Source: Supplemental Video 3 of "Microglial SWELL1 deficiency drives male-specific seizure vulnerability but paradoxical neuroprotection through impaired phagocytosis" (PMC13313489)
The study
The authors delete SWELL1 (LRRC8A), the essential subunit of the volume-regulated anion channel, in mouse microglia, and test what the channel does in seizures, in the tissue response afterwards and in cultured microglia.

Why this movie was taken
It is one of a pair (Videos 3 and 4) from the bead phagocytosis assay, which compares SWELL1 knockout with control microglia. The material available does not say which of the two genotypes is shown here. Primary microglia from mouse pups express tdTomato (red). Latex beads (green, GFP channel) were coated with serum IgG, which microglia bind through Fcγ receptors, and added in serum-free medium. The blue channel is not explained in the text. Single panel, 20× objective, 41 frames; the printed clock runs from 0 to 120 min, so about 3 min per frame if evenly spaced (the methods state 5 min). No scale bar is visible.

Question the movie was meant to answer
Do these microglia take up the beads over two hours, how quickly, in what share of the cells, and how much per cell?

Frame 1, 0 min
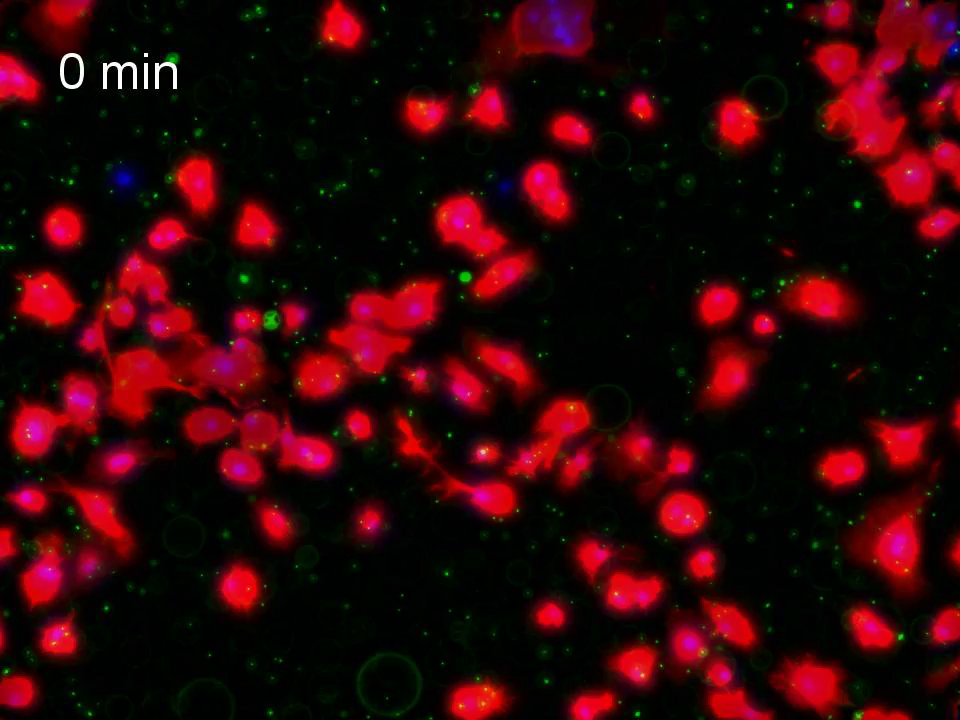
These are primary mouse microglia, the brain's resident phagocytes, filled with tdTomato and offered latex beads coated with IgG. In macrophages and microglia generally, Fcγ receptors bind the IgG and cluster, Src-family kinases and Syk signal, and actin pushes a membrane cup around the particle. PI3K helps the cup close, and the sealed phagosome is carried inward. SWELL1 channels release chloride and small osmolytes when cells swell, so losing them could plausibly alter the volume and membrane changes that engulfment demands. The expectation is contested: in an independent microglial knockout, cell-volume control was impaired but phagocytosis was normal, and knockout macrophages took up IgG-coated red cells normally (PMC9304177). The genotype here is unknown.

At the start, most microglia are compact and rounded or short and polygonal. A few extend tapering processes and some lie in clusters, so reach varies between cells. The unexplained third channel forms a compact spot inside most cells, probably a nuclear stain.

Beads remain largely free between cells, and defocused rings suggest that some are still suspended above them, so delivery may limit early uptake. Cells carry about 1.5 bead puncta each, against about 0.8 in equal patches of bare dish. Roughly half of this starting load could therefore be chance overlap, and the projection cannot separate beads on the surface from beads inside. Uptake must appear as beads gathering over cells, staying with them and rising above the bare dish.

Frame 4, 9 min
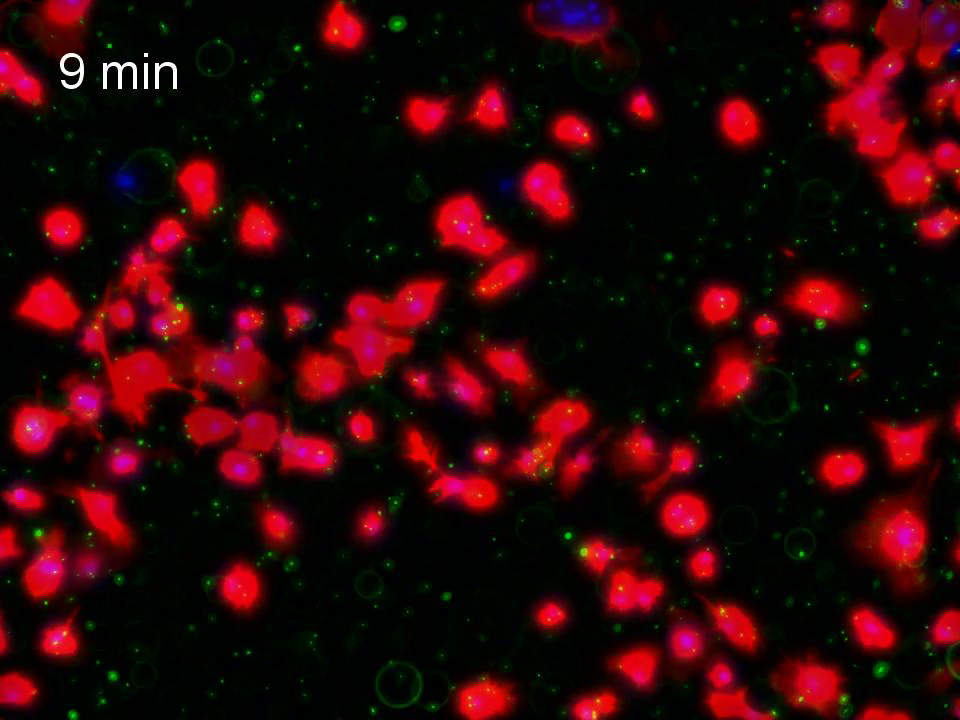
Nine minutes in, the microglia are only beginning to collect beads. Bead coverage over the cells rises by about a third while that over bare dish stays near its starting level, so some beads are already being held. The gain is still only a few puncta in most cells, and free beads remain abundant between them. A bright bead or clump appears over one small central cell at 6 min and is gone by 9 min, so overlap can be a passing encounter. Out-of-focus rings keep appearing in new places, showing that beads are still suspended and contact still depends partly on settling.

The cells' motility machinery is already active. One microglia with a long branched process steadily moves its body and nuclear-region spot into that process while its rear follows, probably through actomyosin contraction behind an anchored leading process. A large cell at the field edge withdraws outward; the bright foci in its third-channel signal resemble mouse chromocentres, favouring a DNA stain. Most other microglia stay put, so bead capture currently depends largely on beads reaching them.

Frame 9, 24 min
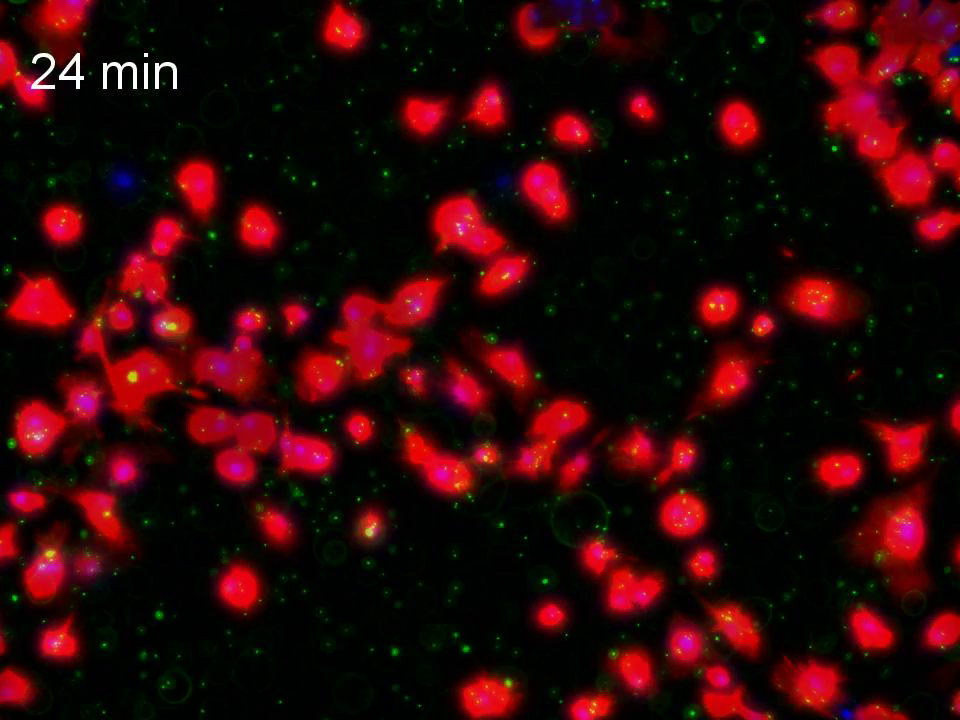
Some microglia have now moved from brief contact to stable bead capture, and bead signal over cells above that of the bare dish has about doubled since 9 min. In one small, isolated cell, a bead clump sits at the margin at 18 min, lies over the body by 21 min and is still there at 24 min. A rounded cell at the edge of the left cluster draws an edge clump over its body between 9 and 12 min and keeps it for the rest of the interval. Edge-to-body movement within about 3 min, then retention, fits Fcγ receptor-driven cup formation, which takes 2–3 min in mouse peritoneal macrophages (PMC7948798), though beads carried over the cell surface could look the same. The clump over the large spread cell nearby appears only at 24 min, so it counts as contact for now.

Capture is uneven: about a fifth of the cells gain clearly more than bare dish does, while many gain a few puncta at most. The migrating microglia has drawn its nuclear region and body up to its shortened leading process, and the side spikes at the base of that process have withdrawn, supporting contractile translocation. It carries only a bead or two while moving; a bead patch appears at its rear margin at 24 min, so this is contact, not yet retention. Movement alone has not ensured capture.

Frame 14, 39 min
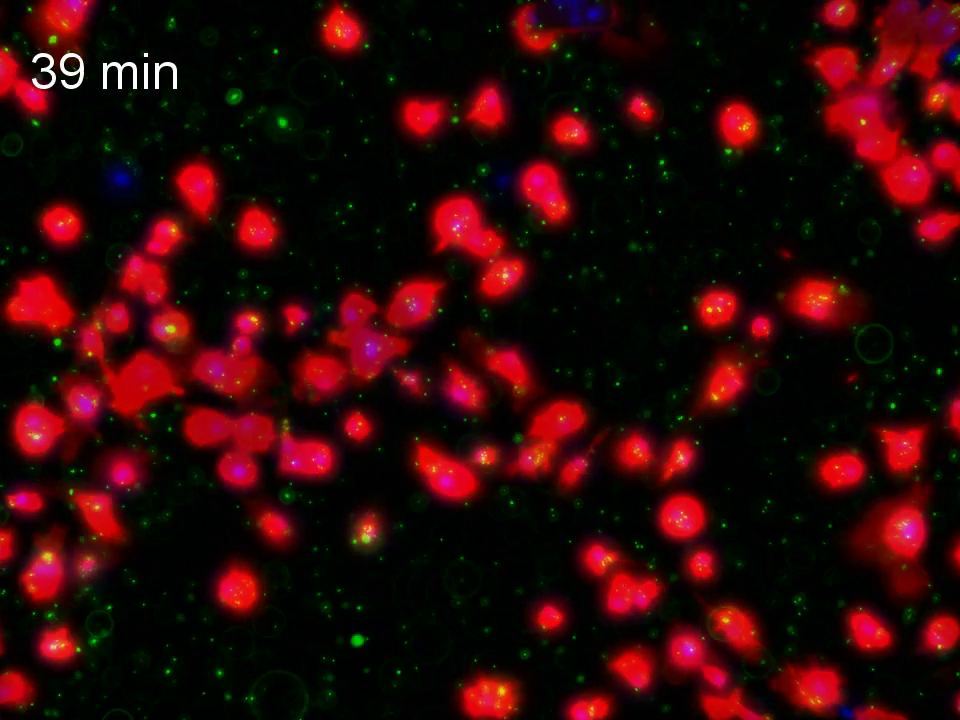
Bead uptake is now a slow accumulation in a subset of microglia, with retention separating real capture from passing contact. The rounded cell at the edge of the left cluster and the small isolated cell both still hold their clumps at 39 min, as expected if the beads are in closed phagosomes or firmly bound by Fcγ receptors. By contrast, the clump over the large spread cell is gone by 27 min, and another over a nearby pair of cells appears only at 33 min. Beads apparently drift over a cell without engaging enough receptors to hold them.

A small cell in the same cluster gathers its puncta into a brighter spot that persists from about 30 min, consistent with added beads or inward transport grouping phagosomes. At the lower field edge, a cell's marginal beads now lie farther over its body, suggesting internalization, though surface transport remains possible. Most cells change little and free beads remain plentiful, so bead supply is probably no longer the only limit; binding or engulfment may also differ between cells.

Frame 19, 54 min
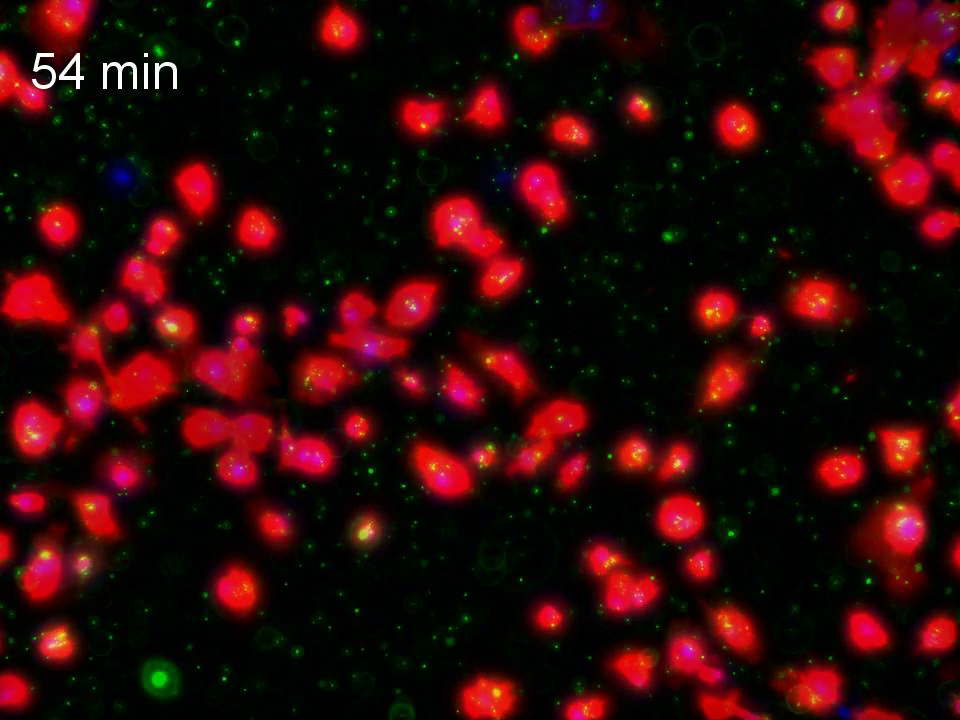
Bead uptake speeds up: the rate of gain over the cells is about twice that of the previous interval, while free beads between cells stay level. About a quarter of the microglia gain clearly more than bare dish does. The clearest are a polygonal cell near the right edge, a small isolated cell in the upper field and a small cell right of centre. Each roughly doubles or triples its load, mostly after 45 min, and keeps it. Successive small captures by Fcγ receptors would produce such steps without depleting the surroundings.

Earlier captures hold. The rounded cell at the left cluster's edge and the small isolated cell keep their clumps, now for roughly 30 to 40 min. Such long retention favours closed phagosomes, though tight surface binding could look the same. The spread cell on the right side of that cluster shows more puncta over its body by 54 min. A defocused ring over a neighbouring spread cell at 48 min does not stay, so that bead was only passing above it.

The microglia also remodel without obvious bead gain. A star-shaped cell near the centre draws in its arms and becomes a flattened spindle, and a slender cell to its lower right retracts a thin process, probably through actomyosin contraction.

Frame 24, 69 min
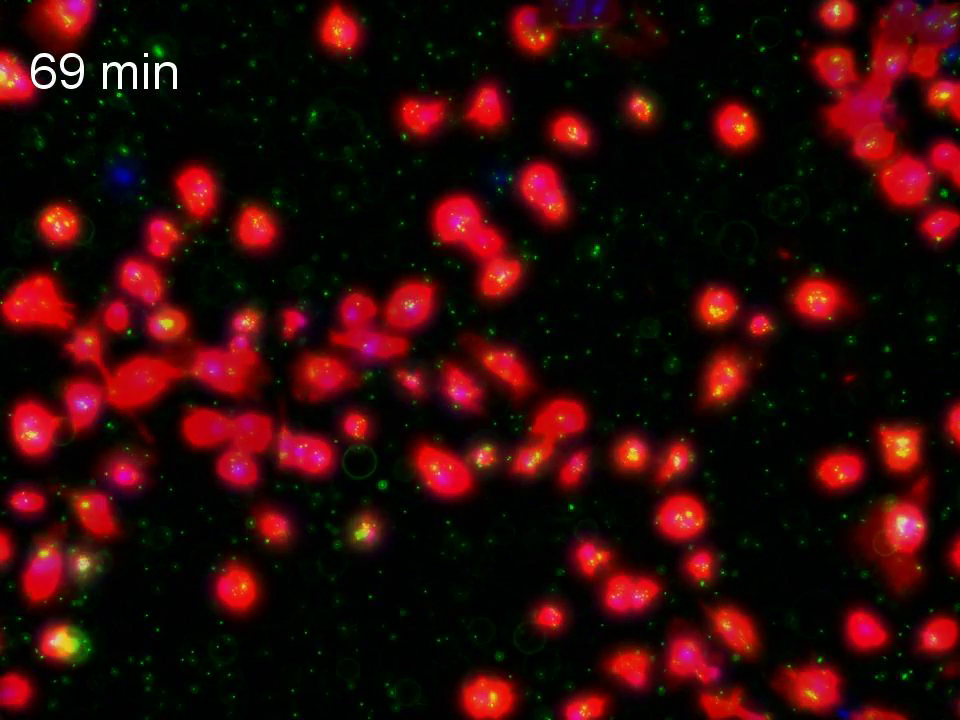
Bead capture is now spreading to more microglia. The isolated round cell above the left cluster goes from a few puncta to a dense group over its body, mostly after 60 min. It barely moves, so beads probably reach it by settling or drifting and are then held by Fcγ receptors. The clump in the rounded cell at the left cluster's edge persists and looks larger, fitting added beads or phagosomes grouping inside.

The most striking event is at the lower left, where a small microglia acquires a large bead-rich body. This body approaches from 54 to 63 min, slows near the cell and overlaps it by 69 min, while the cell hardly moves. The slowing suggests adhesion, but the approach could be drift or pulling by an unseen thin process. Its bright core and halo suggest a bead aggregate or bead-laden debris. It still protrudes beyond the cell, so this is contact, not yet completed engulfment. Free beads remain plentiful.

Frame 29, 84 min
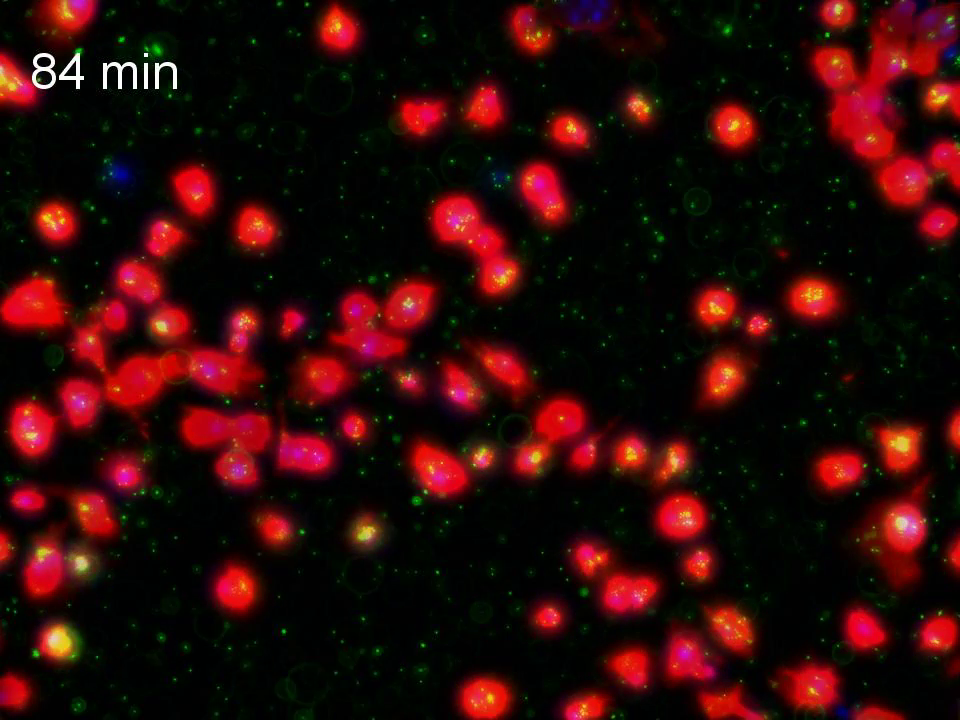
Microglia keep loading beads while some move held beads inward. Bead signal over the cells, above that of bare dish, rises by about a fifth in these 15 min, close to the fastest rate so far, and about a quarter of cells gain clearly. An elongated small cell right of centre raises its load by nearly half and keeps it. Free beads stay level, so uptake is not limited by a falling supply.

The small lower-left cell shows inward movement best. The bead-rich body that protruded at 69 min moves over the cell within about 6 to 9 min and stays there, leaving a rounded cell with a bright core; only its faint halo still overhangs the edge. This strengthens the case for engulfment over simple contact, although wrapping or surface transport would look similar. The isolated round cell above the left cluster also draws its puncta closer together, probably as phagosomes are carried along microtubules. Such tightening is not general: averaged over the loaded cells, beads are no more tightly grouped than at 69 min.

A slender small cell in the row right of centre sends out a thin process without a clear bead gain, so motility and capture remain uncoupled. Some heavily spread cells still gain little, suggesting differences in binding or engulfment between cells.

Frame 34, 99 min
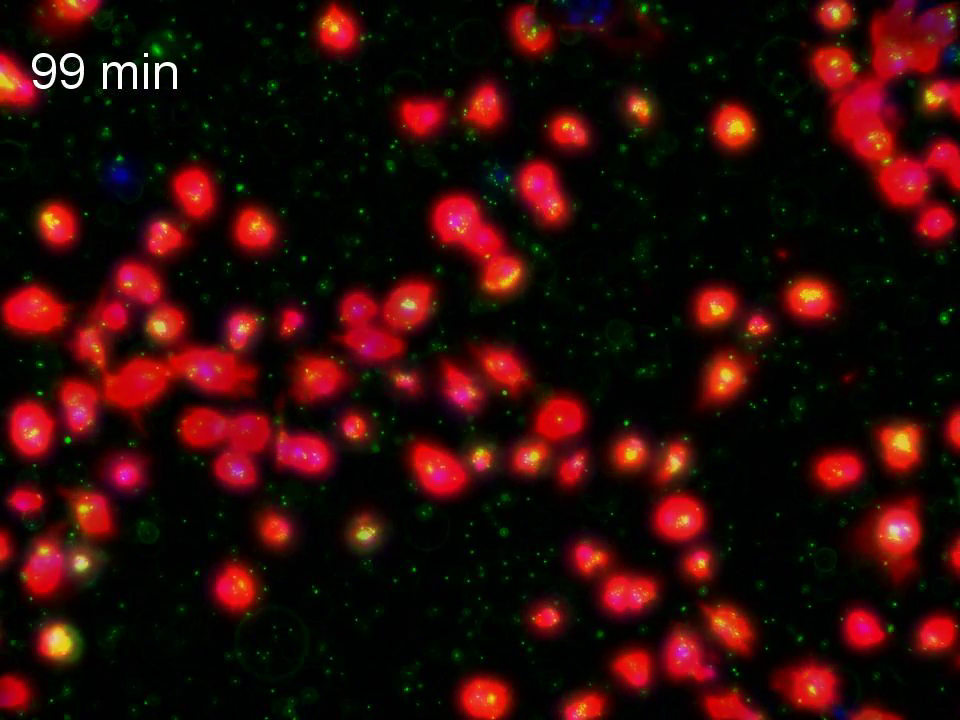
Bead gain slows to roughly half its peak rate but does not stop, and about a third of the microglia still add clearly to their loads. The lowest cell of the central trio gathers its beads into a bright crescent along its outer edge while its total bead signal rises by about a third, so this is fresh capture as well as regrouping.

Some loaded cells pack their beads together. In an elongated cell on the right side of the field, two separate bead groups draw into one main group, and the isolated round cell above the left cluster gathers its beads into a patch at one side. This fits phagosomes moving along microtubules, although surface beads swept together would look similar. Averaged over loaded cells, grouping does not tighten further, so packing is a feature of individual cells. The bead-rich small cell at the lower left keeps its load, further favouring engulfment or firm binding.

Meanwhile, the small cell right of centre withdraws its recent thin process and rounds up, and the spread bead-bearing cell near the right edge draws in its extensions, probably through actomyosin contraction. Large spread cells in the left cluster stay lightly loaded although free beads persist, so capture remains uneven.

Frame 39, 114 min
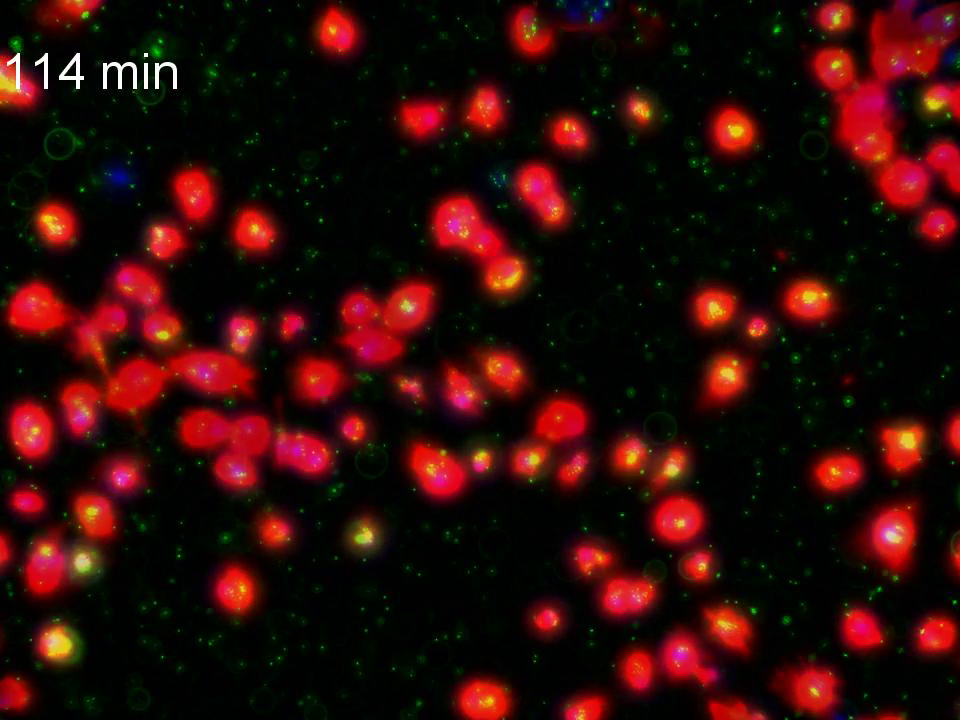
Microglia are still taking up beads, at a bit over half the peak rate, while they retain and rearrange what they hold. About a quarter of cells gain clearly. The lowest cell of the central trio adds another quarter to its load, with the beads still along its outer edge. A dim small cell beside an oval microglia at the lower left brightens most: its dense central bead mass grows by about a third, mainly around 105 to 111 min. Its weak tdTomato could mean a small or unhealthy cell, or a cell above focus. The bead-rich cell near the lower-left margin keeps its load.

In the rounded cell at the left cluster's edge, the compact clump loosens and shifts toward the lower side between about 102 and 108 min, while the cell stays put. Consolidation can therefore be reversed. Small phagosomes move both inward and outward in macrophages (PMC5719076), though shifting surface beads could look similar.

Shape changes continue independently of obvious loading. A small cell within that cluster, already joined to its spread neighbour by a thin process, tapers further with beads strung along it, while a loaded cell below withdraws its pointed extension and rounds up, probably by actomyosin contraction. Free beads persist and several spread cells remain lightly loaded, so bead supply alone still does not explain the uneven uptake.

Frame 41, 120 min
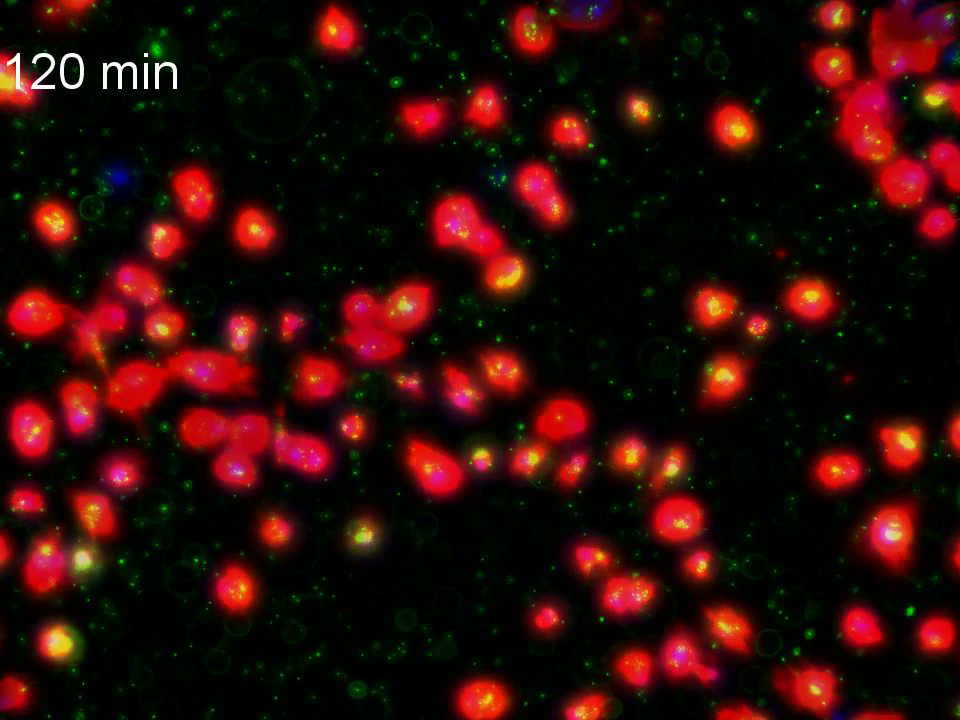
The microglia end the two hours holding their beads and still gaining slowly; in these 6 min only a few cells gain clearly, and no plateau is evident. In the rounded cell at the left cluster's edge, the clump that had shifted toward the lower side becomes compact and more central again by 120 min. Its loosening was therefore temporary, as expected if phagosomes move both ways, though shifting surface beads remain possible. A bead clump touches the margin of a small cell above that cluster at 117 min and is no longer distinct there at 120 min, so retention cannot be claimed. The bead-rich small cell at the lower left and the crescent-bearing trio cell keep their loads.

Overall, uptake is gradual, widespread and uneven: about seven in ten cells now exceed a bead level that almost none had at the start, yet some spread neighbours stay lightly loaded with free beads nearby. The bare dish gathers few extra beads over the same time, so the cells hold beads selectively. Long retention and regrouping favour engulfment, but without a label separating outside from inside beads, true uptake per cell is uncertain. With the genotype unstated, none of this can be attributed to SWELL1 from these cells alone.

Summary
Microglia bind IgG-coated beads through Fcγ receptors. In phagocytes generally, actin then closes a membrane cup and motors move the phagosome inward. Here, cells start with about 1.5 bead puncta each, roughly half of which could be chance overlap. Stable captures appear from about 12 to 24 min in a few small or rounded cells, while a clump over a spread cell was only a passing contact. Bead signal over the cells then climbs throughout, fastest at about 39–84 min and at roughly half that rate afterwards, without a plateau. Signal over bare dish stays nearly level, so settling alone does not explain the gain. The largest single capture came at 54–78 min, when a bead-rich body met a small microglia and came to lie over it. Beads drew closer together mainly before about 69 min; later packing occurred in individual cells, and one clump loosened and re-formed between 102 and 120 min. Free beads persisted, so uptake was not visibly limited by depletion.

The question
The movie answers this partly. Microglia probably do take up beads, gradually and over the whole two hours. About 1% of cells exceed a fixed bead level at 0 min, 15% at 24 min, 40% at 48 min and 71% at the end. Load is unequal: the top quarter of cells holds nearly half of the bead signal, and merged patches cannot be counted. Surface and internal beads are not distinguished, so these are association estimates. In the paired movie, bead signal over the cells above bare dish ends at about half the value here, and 43% of cells pass the same level, although more free beads gather between them. The supplement says uptake is reduced in the knockout, so this movie is probably the control. That is an inference from one field each, with different cells and bead delivery; it does not measure SWELL1's effect. An independent LRRC8A knockout found normal microglial phagocytosis of other particles (PMC9304177).

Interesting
1. Microglia become modestly rounder: total cell outline shortens by about 8%, and much of the change in individual shape comes by 24 min, before most loading. The paired field rounds too, despite less uptake. This argues against membrane use as the main cause; serum-free medium or light stress is possible. Image bead-free and unilluminated controls, and measure cell volume.

2. Bead density is only weakly higher in small cells, and total load is somewhat greater in large ones. The lightly loaded cells are mainly thin, spread ones in clusters. Fcγ receptor density or activation may differ, and the densest small, dim cells may be dying and sticky. Combine Fcγ receptor staining, a viability dye and outside-bead labelling with per-cell counts.

3. Beads gather centrally in some microglia but form a growing outer-edge crescent in one of the central trio. In macrophages, small phagosomes move both ways while large ones go steadily to the nucleus (PMC5719076), so bead or cluster size could decide position; surface beads are the alternative. Test with graded bead sizes, pH-sensitive beads, confocal stacks and dynein or microtubule inhibition.

